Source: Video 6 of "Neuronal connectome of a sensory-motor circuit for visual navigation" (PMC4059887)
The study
The authors trace the neurons connected to the four larval eyes of the marine annelid Platynereis dumerilii by serial-section electron microscopy, and combine this with behavioural tests, including laser ablation of eyes, to ask what the eye circuit does.

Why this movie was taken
It is part of the basic description of how freely swimming larvae behave under light. Many 3-day-old larvae from a laboratory culture (no ablation or drug mentioned) swim in a shallow glass cuvette (6 x 15 mm, walls 3 mm high), filmed through a stereomicroscope. Larvae swim with cilia and appear as small bright spots on black; there is no fluorescent marker. White light comes alternately from the left or right end; according to the caption, white bars at the side of the picture show which. Coloured lines are the tracked paths of a few selected larvae, one colour per larva. Single view. Scale bar 2 mm. Stated time increment 0.07 s; no clock is printed, and some frames in the file are repeats.

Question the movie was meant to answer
Does the side the light comes from affect how larvae swim, and do all larvae behave alike?

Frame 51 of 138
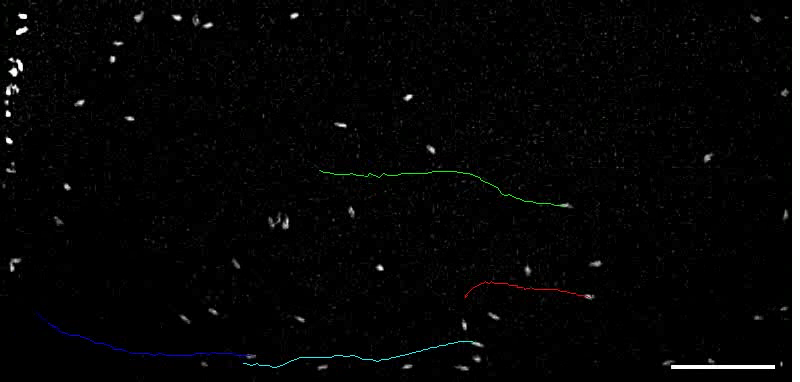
Each spot is a 3-day-old *Platynereis* larva, driven forward by beating bands of cilia and steered by bending its trunk. From other work, its four pigment-cup eyes sit in pairs on the two sides of the head. Their photoreceptors feed layers of brain interneurons, which drive motor neurons of the longitudinal trunk muscles (PMC6019069). Unequal light on the left and right eyes can thus become a one-sided contraction that turns the body while the cilia keep pushing. Switching the light between the ends of the cuvette tests whether larvae reset their heading, and whether all choose the same sign, toward or away.

The light has just switched: it shone from the left end until now and comes from the right end in this frame. The larvae already differed in sign before the switch. Most moving larvae swam toward the left light, roughly 25 against 8, and a group gathered at the wall that is now the dark end. The four tracked larvae did the opposite. Their paths, the longest nearly 5 mm, grew away from the old light, so they now find themselves heading straight at the new one. The gentle bends in these paths fit steering corrections on steady ciliary propulsion, though drift or wall effects could contribute. If light sets heading, both groups should now turn round.

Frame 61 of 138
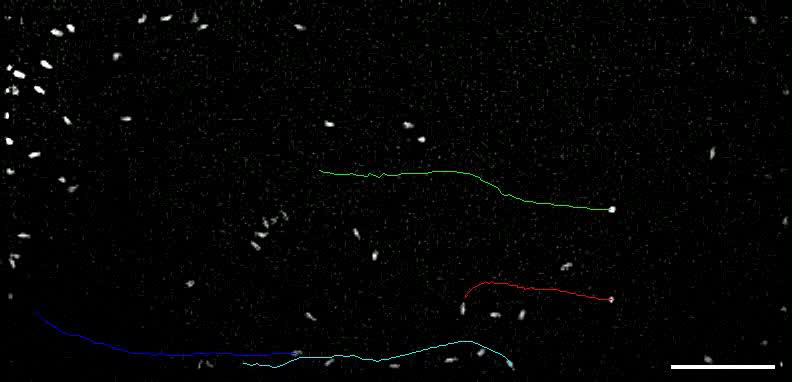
The light-seekers answer the switch first: several larvae at the dark-end wall turn off it and swim into open water, toward the new light. They stay pressed there for only about 0.2 to 0.5 s, then peel away almost together, while a few remain. They had gathered under the earlier illumination of that end, so they are light-seekers following the source, not light-avoiders. Mid-water larvae that had been swimming toward the old light turn as fast: most of those that can be followed begin moving toward the new source within about 0.3 to 0.6 s. That leaves time for the eyes to compare the two sides and for the trunk muscles to bend the body.

The tracked light-avoiders still point at the new source and are slower to respond. The red-tracked larva slows almost to a stop, the cyan-tracked one bends toward the side wall and halts there, and the green-tracked one advances but ends foreshortened, perhaps starting to turn. The blue-tracked larva swims straight on. A larva aligned with the beam gets similar light on both sides, which could delay its turn. Muscle-driven bending could produce the turns that have begun, though tilting in depth or wall contact could contribute.

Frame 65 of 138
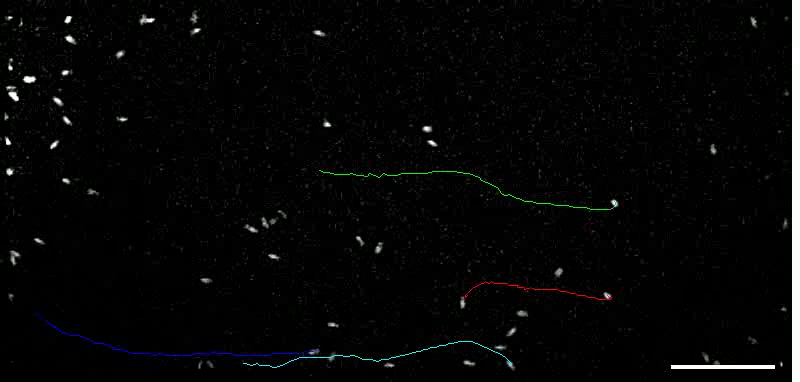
The population is now reversing in both directions, as expected if larvae differ in the sign of their phototaxis. Larvae from the dark-end group keep spreading into open water toward the light, several on oblique courses, while a few remain against the wall. The red-tracked larva, nearly stopped before, begins to go back along its own path, away from the light, about 0.7 s after the switch. The green-tracked larva loses its forward progress and veers sideways, so it has so far turned but not reversed. The blue-tracked larva still advances toward the light, by roughly 0.35 mm (a little over 1 mm/s if the stated interval holds), and cyan stays at the side wall.

Among untracked animals, most in mid-water move toward the light, but two near the red-tracked larva do not yet. One of them had been swimming toward the old light and is only now bending off that course, and the other drops across the light axis; both may simply be late to turn. Neighbours on such different courses argue against bulk water flow. Red's turn favours escape from the new source, with one-sided muscle contraction probably redirecting ciliary thrust, but such a short backtrack could still be spontaneous.

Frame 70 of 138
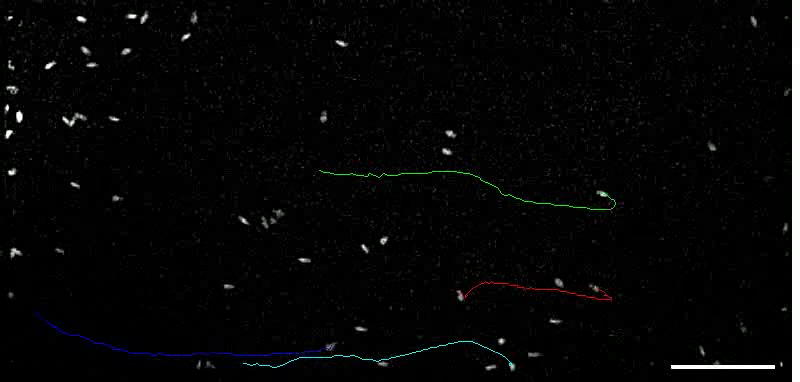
The green-tracked larva has now reversed, joining the red-tracked one in swimming away from the light. Both had swum away from the old source too, so each has kept its sign and changed its heading to suit the new one. Green first creeps round a hairpin only about 0.35 mm wide, little more than a body length, then picks up speed. That fits trunk bending redirecting ciliary thrust, probably with the longitudinal muscles contracted on one side until the body points down-light. Red keeps backtracking at roughly 0.8 mm/s.

Most untracked mid-water larvae continue toward the light, a few passing others headed the opposite way. Some are still reorienting: the larva near red that had been on its way to the old light now swings round toward the new one. At the dark end one beside the wall swings its body round, and three come close together, perhaps by chance.

Blue advances until it overlaps another larva coming off the side wall, and it tilts away from that wall just before they meet. It was a light-avoider under the earlier light, so its continued advance probably means that it has not yet turned. Cyan stays at the side wall.

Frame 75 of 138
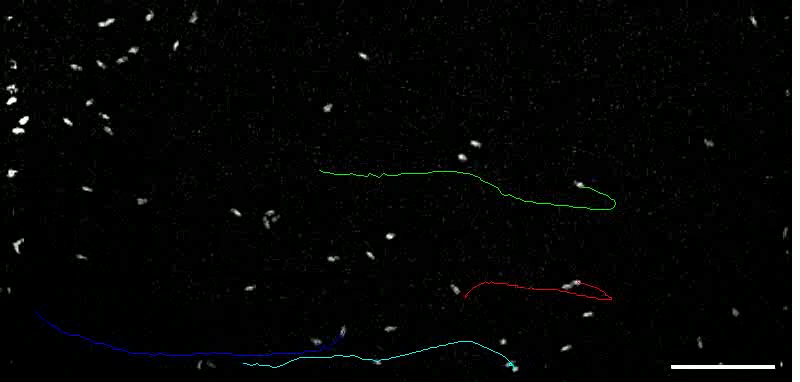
The blue-tracked larva comes out of its encounter swinging sideways, away from the nearby side wall, and its advance toward the light dwindles. The larva it overlapped separates and sets off down-light. Blue was already tilting before they met, so its swing is most simply a late avoidance turn, although contact could have contributed, and the identity of the two rests on body orientation during the overlap. If so, light-avoiders answer the same switch at different times, perhaps because each must build up enough left-right eye contrast before the trunk muscles commit to a turn; variable body orientation at the switch or wall contact could also explain the spread.

Green and red, with their turns made, swim steadily down-light at roughly 1.3 and 1 mm/s if the stated interval holds. Red meets and overlaps the untracked larva that has just turned toward the light.

At the dark end, the larva beside the wall completes its swing and starts moving off. The three that had come close together separate, supporting a chance encounter, and one swims toward the light past a neighbour going toward the dark wall. Cyan stays at the wall, where another larva swims up along the side wall to meet it.

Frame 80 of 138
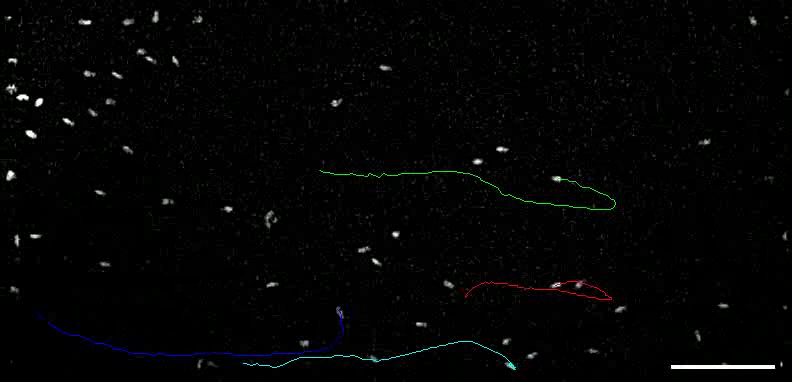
The blue-tracked larva is carrying its turn through: its heading is now across the light axis and begins to tip back down-light. It covers about 0.4 mm while curving, roughly 1.1 mm/s at the stated interval, so the cilia probably keep pushing while trunk bending redirects the thrust. This arc is broader than green's tight hairpin, so the manoeuvre varies between larvae. Blue has still not swum clearly away from the light.

Green and red hold their down-light courses. Red emerges from its encounter and swims on, but the light-seeker it overlapped gets only about 0.25 mm further and almost stops. Contact may have halted it, or its cilia may have paused: larvae of this age arrest all their ciliary bands together from time to time (PMC5531833). At the side wall, the larva that had swum up to cyan crosses its position and continues obliquely toward the light, while cyan stays. Being held by the wall is thus not inevitable, though the passing larva never stopped there.

At the dark end, more larvae leave obliquely. A V-shaped object beside the wall separates into two larvae: one swims toward the light, the other stays.

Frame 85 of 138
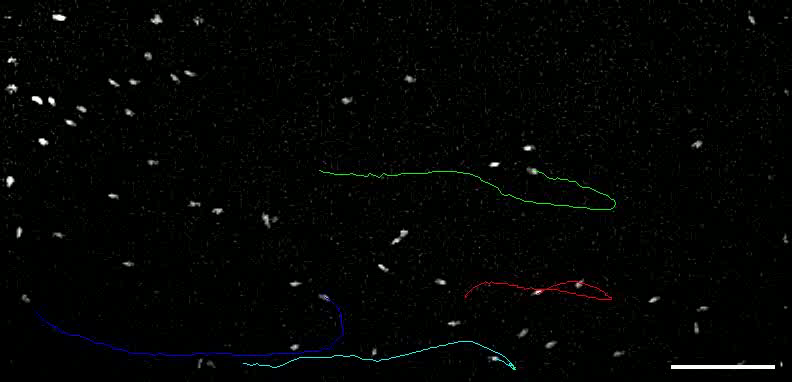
Cyan, the last of the tracked larvae to turn, now leaves the side wall and doubles back sharply, swimming about 0.3 mm down-light. It had swum away from the old light too, so this is most simply a delayed avoidance turn, about 2 s after the switch, perhaps held up by wall contact. Blue completes its broad arc and at last moves away from the light, as predicted. With green and red holding course, all four tracked larvae have reversed after the same switch. Green, red and blue make roughly 1.1 to 1.4 mm/s at the stated interval, so thrust is sustained while trunk bending has probably reset the heading.

Opposite phototactic signs still coexist: two untracked larvae swim toward the light close to green's down-light course, and dark-end larvae keep moving out into open water. The light-seeker that red met stays put where they parted, and a few larvae remain at the dark wall, so not every animal is progressing.

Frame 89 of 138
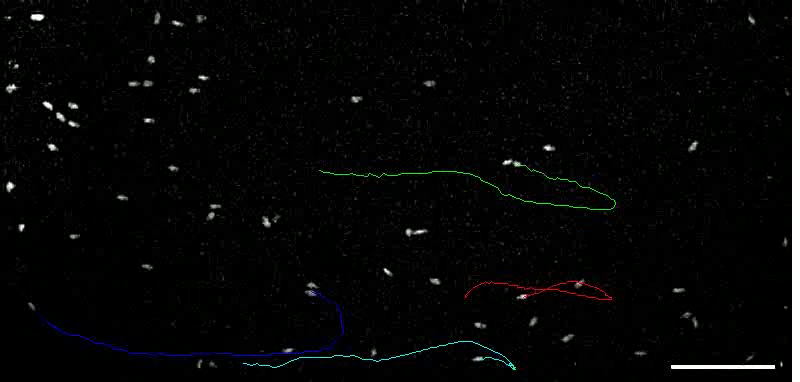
With their turns complete, all four tracked larvae have settled into sustained down-light swimming. Cyan, which had only just doubled back, covers another 0.3 mm almost straight along the side wall. This strengthens the case that its reversal was a delayed avoidance turn, not a brief rebound off the wall. All four now move at roughly 1 to 1.2 mm/s at the stated interval. The cilia probably supply steady thrust while the trunk muscles need only small corrections, because a larva aligned with the beam receives nearly balanced light on its two sides.

Green and blue each come alongside an untracked larva swimming toward the light, without visibly stopping or being deflected. Such head-on encounters again argue against bulk flow and favour opposite phototactic signs.

At the dark end, several larvae advance into open water, but one cuts obliquely across the light axis and another moves back toward the wall. The larva beside red's path still stays put. Departure from the wall is therefore not uniform.

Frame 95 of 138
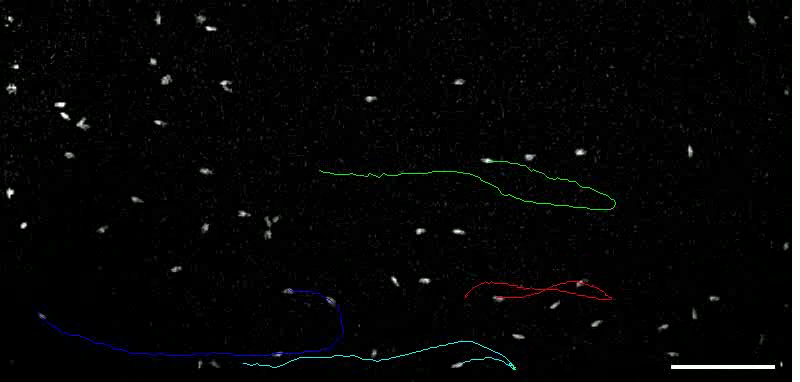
The two phototactic signs now run side by side as steady behaviours, with little turning among the tracked larvae. All four continue down-light, covering 0.3 to 0.5 mm each, roughly 1 mm/s at the stated interval. The larvae that met green and blue have passed them and are still heading toward the light. Blue's neighbour travels along blue's fresh arc in the opposite direction, so the same water and illumination probably yield opposite steering. That could reflect a reversed link between eye input and trunk muscle, or a different internal state; the movie cannot say which.

Avoidance is not confined to the tracked animals: an untracked larva that had crept away from the old light swims about 0.5 mm back to the dark wall. Another also heads there, past a neighbour going up-light, but it is no avoider by this test. It was swimming that way, toward the old light, before the switch, paused, and then carried on, so a few larvae did not reset their heading at all. Most dark-end larvae keep advancing toward the light. Light-seekers differ in speed: in mid-water, one draws away from its slower neighbour, perhaps through differences in ciliary thrust or body tilt.

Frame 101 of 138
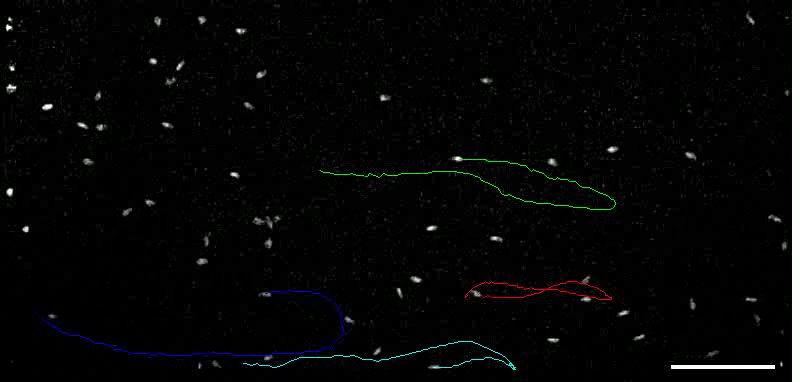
Both signs of phototaxis persist as steady swimming, and avoidance extends beyond the tracked animals. All four tracked larvae keep going down-light, covering about 0.4 to 0.6 mm each with only slight bends. Red is now within roughly 0.2 mm of where its path began, so it has almost undone its earlier displacement, as expected if the larvae steer by light direction.

In the light-facing half, an untracked larva swims about 0.5 to 0.6 mm down-light between animals going the other way, and another moves inward from the light-end wall. The first had swum away from the old light and turned after the switch, like the tracked larvae. A third, nearer that wall, swings its body from across the light axis to an oblique angle while barely advancing. Its trunk muscles probably turn it without much net thrust, though tilting in depth could look similar.

Speed varies among light-seekers: one in mid-water covers about 0.7 mm while its neighbour makes 0.2 mm. The larva halted beside red's path begins to stir, creeping little more than 0.1 mm as its body swings across the light axis. Its standstill was therefore temporary, as a ciliary arrest would be, not death or attachment.

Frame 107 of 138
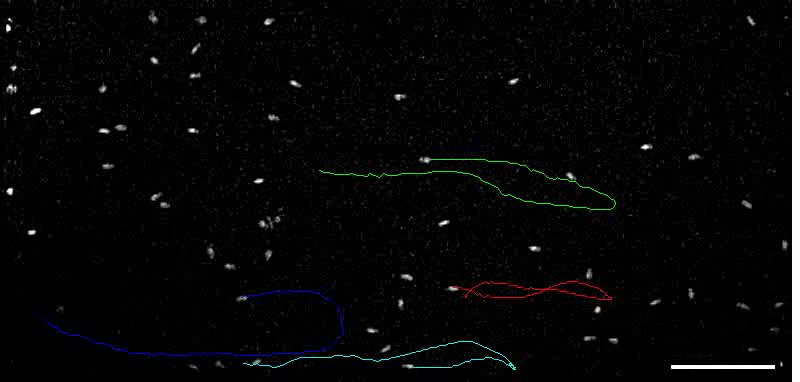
The avoiders keep swimming down-light, and red's course now suggests what they steer by. Red passes the point where its path began and continues about 0.25 mm beyond without slowing. It is therefore unlikely to be returning to a former place; the direction of light is the likelier cue. All four tracked larvae cover roughly 0.45 to 0.65 mm, with green fastest at about 1.5 mm/s at the stated interval, so ciliary thrust has not faded since the turns.

Near red's old turning point, an untracked larva stops advancing toward the light and swings almost at right angles, its body turning across the light axis. One-sided muscle contraction probably redirects it. It could be a very late avoider, but a spontaneous turn or a tilt in depth would look similar.

Elsewhere both signs continue: two larvae beyond red approach each other from opposite directions, closing to about 0.5 mm, and dark-end larvae mostly keep moving up-light.

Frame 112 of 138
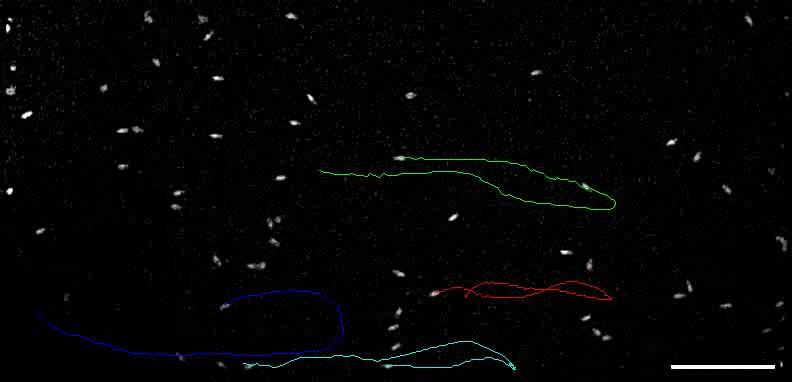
The avoiders are cruising down-light, with steering now reduced to mild course bends. All four tracked larvae cover about 0.35 to 0.5 mm, roughly 1 to 1.5 mm/s at the stated interval, green again fastest. Blue and red both curve gently off the light axis, so avoidance probably tolerates some heading error before the trunk muscles correct it; drift could add to this.

In mid-water, a larva with its body oblique to the beam swings into line and then pulls ahead of its neighbour, covering about 0.4 mm to the other's 0.2 mm, as expected once ciliary thrust points up-light. Another does the reverse: its body tilts progressively more across the axis, bending its course sideways, which may be a spontaneous turn.

Both signs still coexist: the two larvae beyond red close to about 0.25 mm from opposite directions, another pair meets in the dark half, and one larva swims back toward the dark wall. Most other larvae continue up-light.

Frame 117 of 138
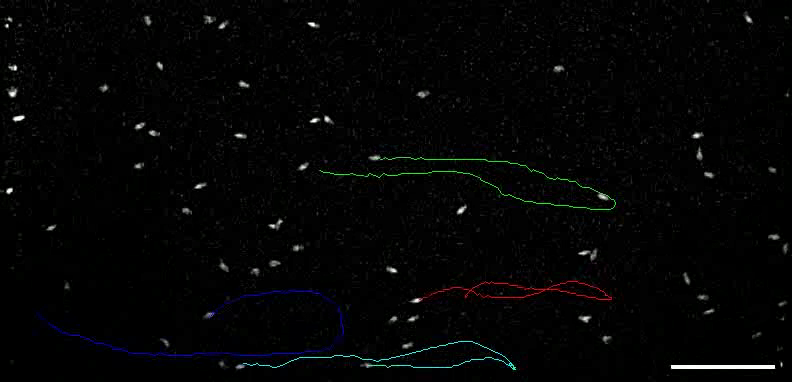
Both phototactic signs persist under the unchanged illumination, and the avoiders still cruise instead of relaxing back toward random swimming. All four tracked larvae gain about 0.35 to 0.5 mm down-light, roughly 1 to 1.4 mm/s at the stated interval, with green fastest. Blue and red stay oblique to the beam, so small heading errors apparently do not trigger an immediate correction.

The two larvae just ahead of red pass each other and separate, and the pair that met in the dark half overlaps and then parts, most simply by passing. Encounters therefore seldom reset heading.

Beside that second pair, another larva swings its body from across the light axis to nearly along it while barely advancing, close against a neighbour. Its trunk muscles probably turn it with little net ciliary progress, though contact or tilting could contribute. The larva that had tilted across the axis keeps its sideways course, so its bend was more than a momentary wobble.

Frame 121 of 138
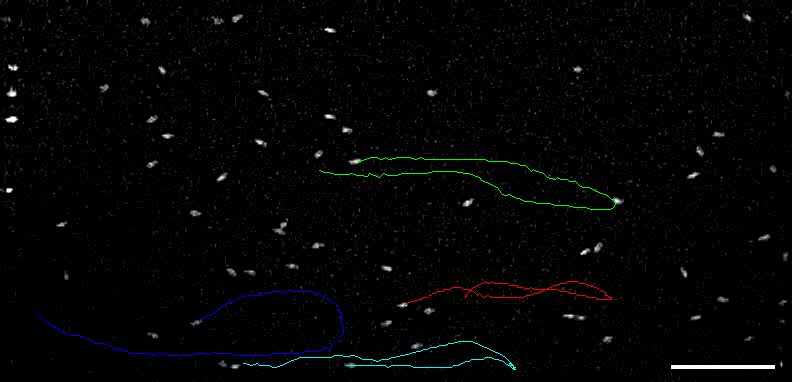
The light-avoiders are still cruising, and three more untracked larvae near the light end head down-light as well. Those three cover about 0.2 to 0.3 mm while two neighbours swim up-light by about 0.4 mm, so the opposite responses persist even close to the source. All four tracked larvae add about 0.3 to 0.4 mm, roughly 1 to 1.4 mm/s at the stated interval. Blue stays some 30° off the light axis, again suggesting loose course control.

Among the light-seekers, two that were side by side drift apart as one veers sideways; the other rocks its body across the axis while still advancing. Alternating trunk contractions probably cause the rocking, although body rolling could look similar. The larva approaching green holds an oblique course, and their separation halves to about 0.7 mm.

Two touching larvae in the dark half barely advance while a neighbour covers 0.4 mm. Contact may be stalling them, a possible exception to the free passing seen earlier.

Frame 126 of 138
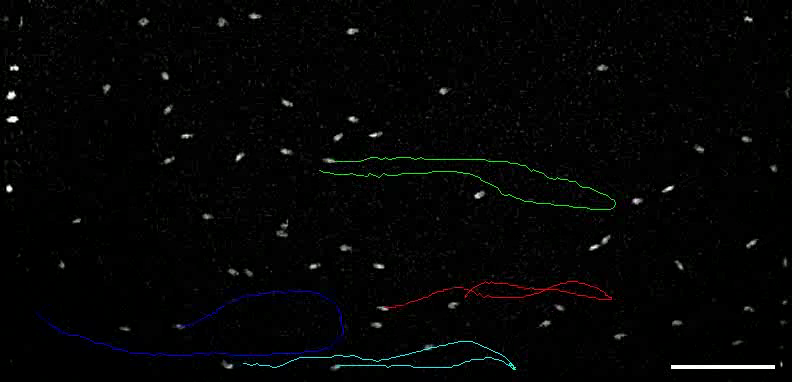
Blue now trims its heading, the clearest correction so far among the cruising avoiders. Its course, some 30° off the light axis before, flattens to nearly down-light while it covers about 0.35 mm. Asymmetric light on the eyes probably drives a weak one-sided trunk contraction, applied late because small errors are tolerated; drift or a tilt in depth could also straighten the path.

Green, still fastest at roughly 1.5 mm/s at the stated interval, passes the larva approaching it with about 0.4 mm to spare, and neither visibly swerves. Red continues at about 1 mm/s and cyan nearer 0.8 mm/s.

The touching pair in the dark half stays stalled while a neighbour swims about 0.6 mm up-light. This strengthens the idea that contact can hold larvae back, although both could simply be inactive. Beyond red, two adjacent untracked larvae swim down-light and diverge, showing that larvae with the same sign still steer individually.

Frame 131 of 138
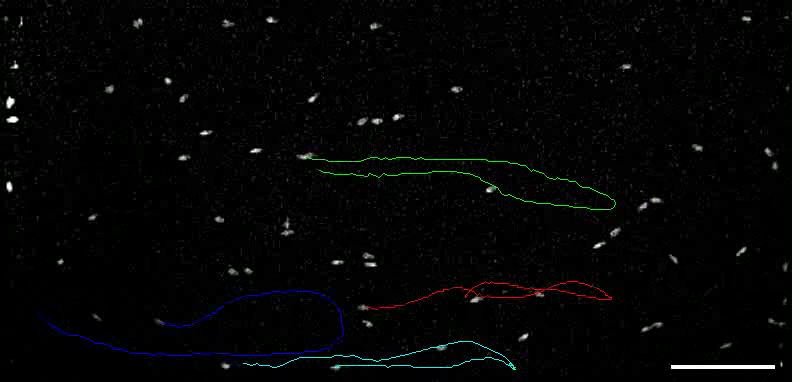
The avoiders now diverge: green, red and blue keep swimming down-light at roughly 1 to 1.3 mm/s (stated interval), but cyan stops beside the side wall. No other larva was resting at that spot beforehand, so this is cyan itself that has halted. Wall contact may be holding it, or its cilia may have paused, as larvae of this age do spontaneously (PMC5531833).

Blue's trimmed course carries past the light axis and tips slightly to its other side. Such weaving fits left-right eye comparison driving alternating trunk corrections, though helical swimming could look similar.

Green meets a light-seeker head-on until their bodies overlap, most simply at different depths. Among nearby light-seekers, two veer obliquely and then level out while covering about 0.5 mm, so up-light swimmers also correct their headings.

The touching pair in the dark half remains stalled, but two larvae about 0.3 mm apart near blue's arc also stay put. This weakens contact as the cause and favours simple inactivity.

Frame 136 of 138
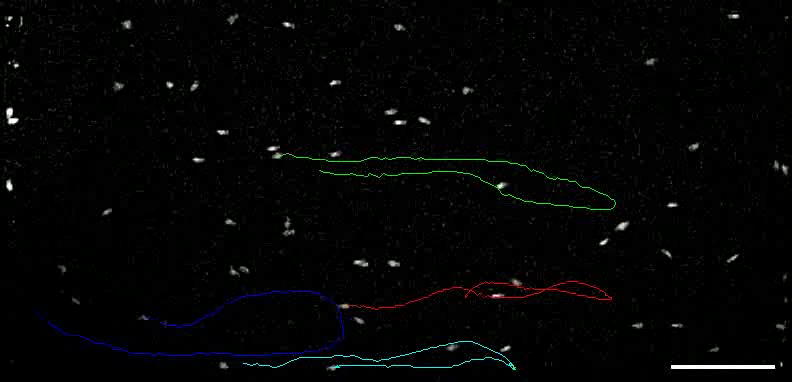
Opposite steering persists to the end of this sequence. Green, red and blue continue down-light, covering about 0.35 to 0.5 mm (1 to 1.4 mm/s at the stated interval). The light-seeker that overlapped green emerges behind it still heading up-light, which confirms a pass. Green then draws alongside a second light-seeker and dips by less than 0.1 mm, perhaps from contact or a routine correction. Near the light end, another overlapping pair separates in opposite directions.

Above green's path, a light-seeker rotates from an oblique course nearly into line with the beam while covering 0.5 mm. Asymmetric eye input probably drives that bend, although body rolling could contribute.

Cyan remains at the side wall, so its stop has lasted, whether from wall contact or ciliary arrest. The touching dark-half pair also stays put. Light direction therefore sets heading in most moving larvae, but not its sign or whether every larva swims. The movie does not show where in the eye-to-muscle circuit that sign is set.

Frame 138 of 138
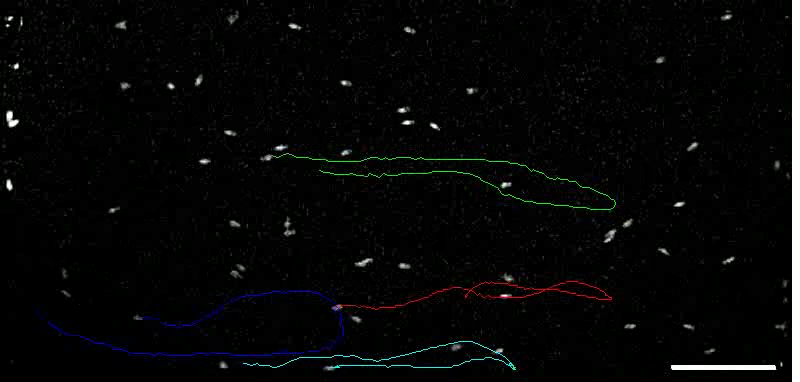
Both signs of phototaxis continue to the last frame, with no sign over the roughly 6 s since the switch that either group is adapting to the light. Green, red and blue gain about 0.1 to 0.2 mm down-light, while several mid-water light-seekers gain 0.15 to 0.25 mm up-light. Swimming speed is therefore similar in the two groups, so their difference probably lies in steering, not in ciliary thrust.

Among three neighbouring light-seekers, two hold their course, but the third tilts and veers sideways while still advancing. Weak one-sided trunk contraction could do this, as could body rolling. Near the light end, an overlapping pair appears to part in opposite directions, and the larva moving down-light closes on another coming up, again most simply by passing.

Cyan stays essentially at the side wall, its shift too small to show that swimming has resumed, and the stalled dark-half pair has not moved. Light direction thus orients most active larvae, but individuals differ in sign and activity.

